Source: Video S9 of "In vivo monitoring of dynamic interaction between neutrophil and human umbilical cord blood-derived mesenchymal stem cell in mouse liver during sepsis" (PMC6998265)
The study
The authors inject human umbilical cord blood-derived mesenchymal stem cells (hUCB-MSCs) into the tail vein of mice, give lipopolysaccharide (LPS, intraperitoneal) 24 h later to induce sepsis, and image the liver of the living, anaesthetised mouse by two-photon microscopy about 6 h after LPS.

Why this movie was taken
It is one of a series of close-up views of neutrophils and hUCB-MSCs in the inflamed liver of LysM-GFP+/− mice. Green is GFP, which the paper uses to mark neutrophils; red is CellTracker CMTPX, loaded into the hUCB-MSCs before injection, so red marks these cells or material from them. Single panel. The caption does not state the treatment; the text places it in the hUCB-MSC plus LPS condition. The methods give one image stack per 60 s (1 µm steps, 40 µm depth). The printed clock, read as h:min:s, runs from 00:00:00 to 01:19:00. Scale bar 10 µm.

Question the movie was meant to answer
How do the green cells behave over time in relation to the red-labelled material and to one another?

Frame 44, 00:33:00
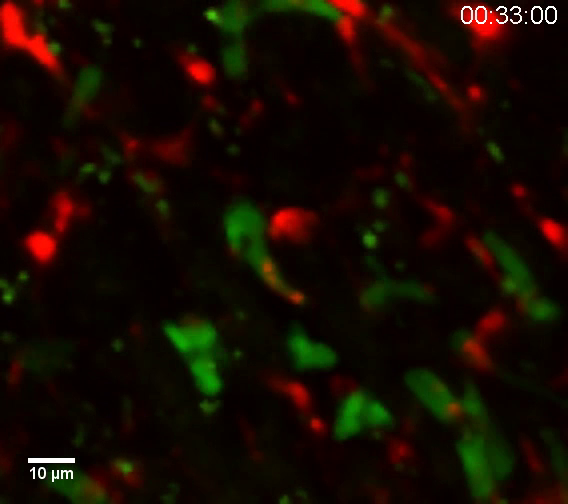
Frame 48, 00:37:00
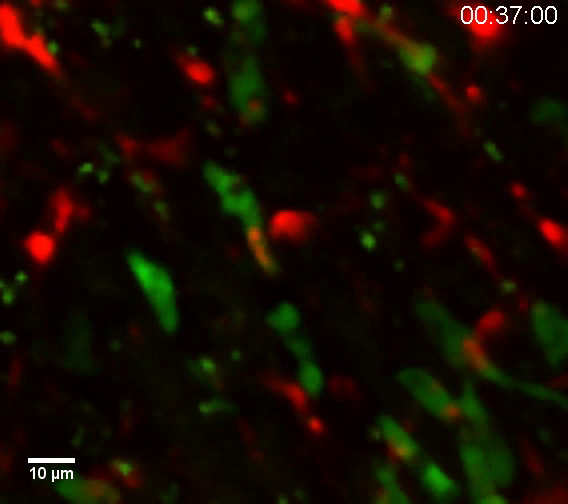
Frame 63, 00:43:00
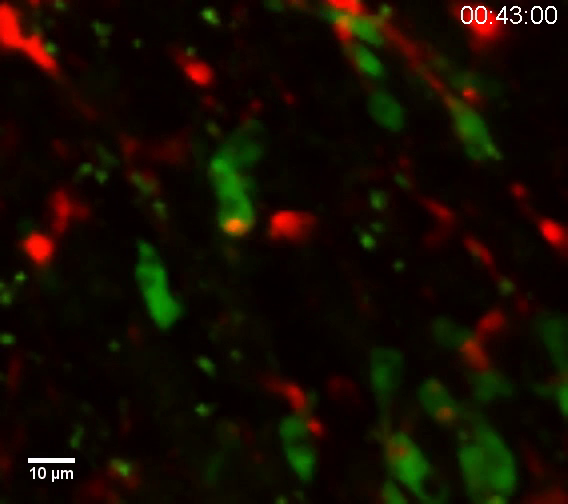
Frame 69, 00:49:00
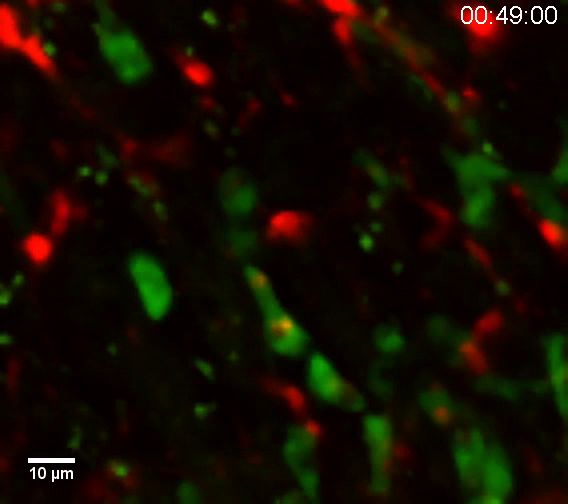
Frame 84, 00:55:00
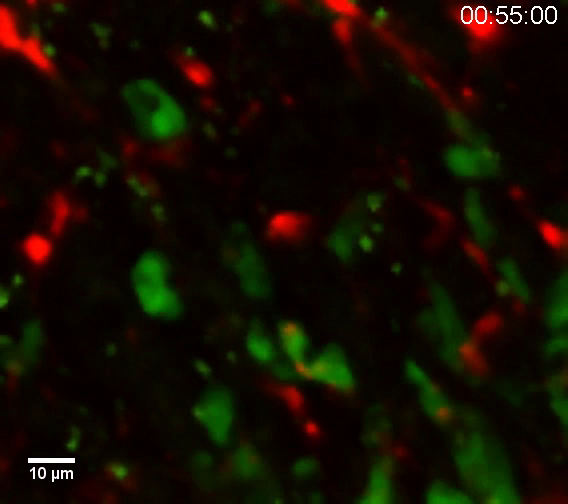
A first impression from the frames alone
The cargo carrier shuttles over the same short path instead of leaving. Seen: the carrier passes the large fixed body outward at about 33-39 min, returns at 44-55 min, goes out again at 59-68 min, and the cargo-bearing group moves back toward it at 76-79 min. Many neighbours cross the region and leave in much less time. Inference: the carrier may be locally retained, by cargo-induced change in motility, by a local cue, or by a vessel segment blocked by other cells at each end. It is one cell, so a quasi-regular reversal may be chance.

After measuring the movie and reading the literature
Debris-carrying neutrophil turns back twice in narrow track
In one movie of a living mouse liver, one spot of stem-cell debris carried by a neutrophil went forward, back and forward again along a narrow track over an hour, but one neighbour without visible debris stayed about as long, so nothing shows that the debris holds its carrier there.

The test that would decide this, reversal and residence of carriers against non-carriers over many tracks, could not be run. There is one carrier here and one in Video S8, and my tracker misses turns that are plain to see. What follows is one cargo track in one movie.

A neutrophil carrying red stem-cell debris was said to shuttle over one short path instead of leaving. Two of the three claimed turns are secure. After removing frozen frames and drift, the debris runs from about 10 to 59 µm along a narrow line by 39 min, returns to about 24 µm at 56 min, and runs out to 71 µm at 69 min (kymograph). The last return is about 6.5 µm in ten minutes, around a field jump at 73 min.

The debris is continuous; its owner may not be. At 25-29 min the carrier and a dim partner overlap and seem to pass each other. At 51-60 min three or four cells pile up and outlines cannot be assigned.

The contrast with neighbours is not established. One bright neighbour without visible debris stays from 11 to about 70 min, and the first partner, on the same path, probably advances 10 µm and retreats 19-26 µm. In the other direction, several neighbours do cross within about 10-20 min, and automatic turn rates of other cells are lower than the carrier's: 1 turn over 10 µm in 184 cell-minutes here, 5 in 1254 in S2, 14 in 1089 in S10. The tracker undercounts, so a difference is neither shown nor excluded. A random walk fitted to the track makes two such turns in 55% of runs. The one other carrier, in Video S8, moves about 64 µm without turning back, in a shorter clip.

Ordinary crawling in a narrow, crowded track explains this best. Whether contact causes the turns is untested. Both large turns occur with other cells touching, but only two of four arrowed contacts are followed by a large turn: contact 1 ends in passing, the turn after contact 3 comes about six minutes late, and the cargo stalls at 69-70 min before contact 4. The large red body is not a clear attractor; the debris dwells near it but goes about 20 µm beyond on both sides.

The source paper uses the movie for contact frequency only. In marrow, a debris carrier was seen to travel away quickly (PMC3625565). The reversal is unreported but ordinary.

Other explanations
The main reading covers turns by chance or by crowding; the rivals to it follow.
1. Chance turning of a persistent walker, no role for contact (about 35%, within the main reading). For: null of 55%; the stall at 69-70 min precedes contact 4. Against: both large turns occur in contact, but contacts are frequent.
2. Cargo handed to another cell in an overlap, so no single cell shuttled (about 15%; can coexist with the main reading). For: overlaps at 25-29 and 51-60 min; red briefly in two cells at 44-47 min. Against: cargo ends in the bright cell after both the 44-47 min and the 51-60 min overlaps.
3. Cargo-induced local retention (about 10%). For: automatic turn rates of other cells are lower, and several neighbours cross fast. Against: one cargo-free neighbour stays about 60 min; 0 of 1 other carrier turns back (Video S8).
4. Local attraction by the large fixed red body (about 5%). Against: cargo passes within about 7-10 µm of it, does not arrest for good, and goes about 20 µm beyond on both sides. It does dwell at 7-10 µm from it at 34-38 and 40-46 min, which counts for a weak effect.
5. Drift or display artefact for the two large turns (under 2%): registered out. It may contribute to the third.

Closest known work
Nearest opened: PMC3625565 (passages): LysM-GFP mice, labelled hMSCs and LPS, calvarial marrow. GFP+ cells take up hMSC fragments and one carrier crosses the marrow at high speed over 60 min. Same: a debris carrier followed live. Different: the carrier leaves; dim GFP suggested a monocyte; no reversal in the passages read. Left as new: one cargo track in liver with two reversals, a description only.
PMC7527534 (opened in passages): liver imaging review; iNKT cells crawl along sinusoids without directional bias and make U-turns at burn borders. Same: non-directional crawling and turning in sinusoids. Different cell type, no cargo.
PMC5161303 (abstract only): cells colliding on one-dimensional tracks reverse, stick or walk past; a model, not neutrophils.
PMC8653704 (abstract only): review of neutrophil forward and reverse migration in microfluidic devices; no cargo, no liver.
PMC6998265 (source, opened): the same movie, contacts only.

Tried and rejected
Two automatic linkers swap or lose cells in overlaps and miss the carrier's two known turns, so their counts are reported but not used as a test. Phase correlation straight to frame 1 gave larger, inconsistent shifts; chained registration was used and checked on the fixed red body. The random-walk null is fitted to the same track. Turns in Video S2 (vessels labelled, 0.83 µm/px) were not verified by eye. Contact as a general cause of turning was dropped as the headline after counting 2 of 4 contacts. Ten title/abstract searches gave no direct precedent for back-and-forth neutrophil crawling in sinusoids: a limit of the search, not evidence of novelty.

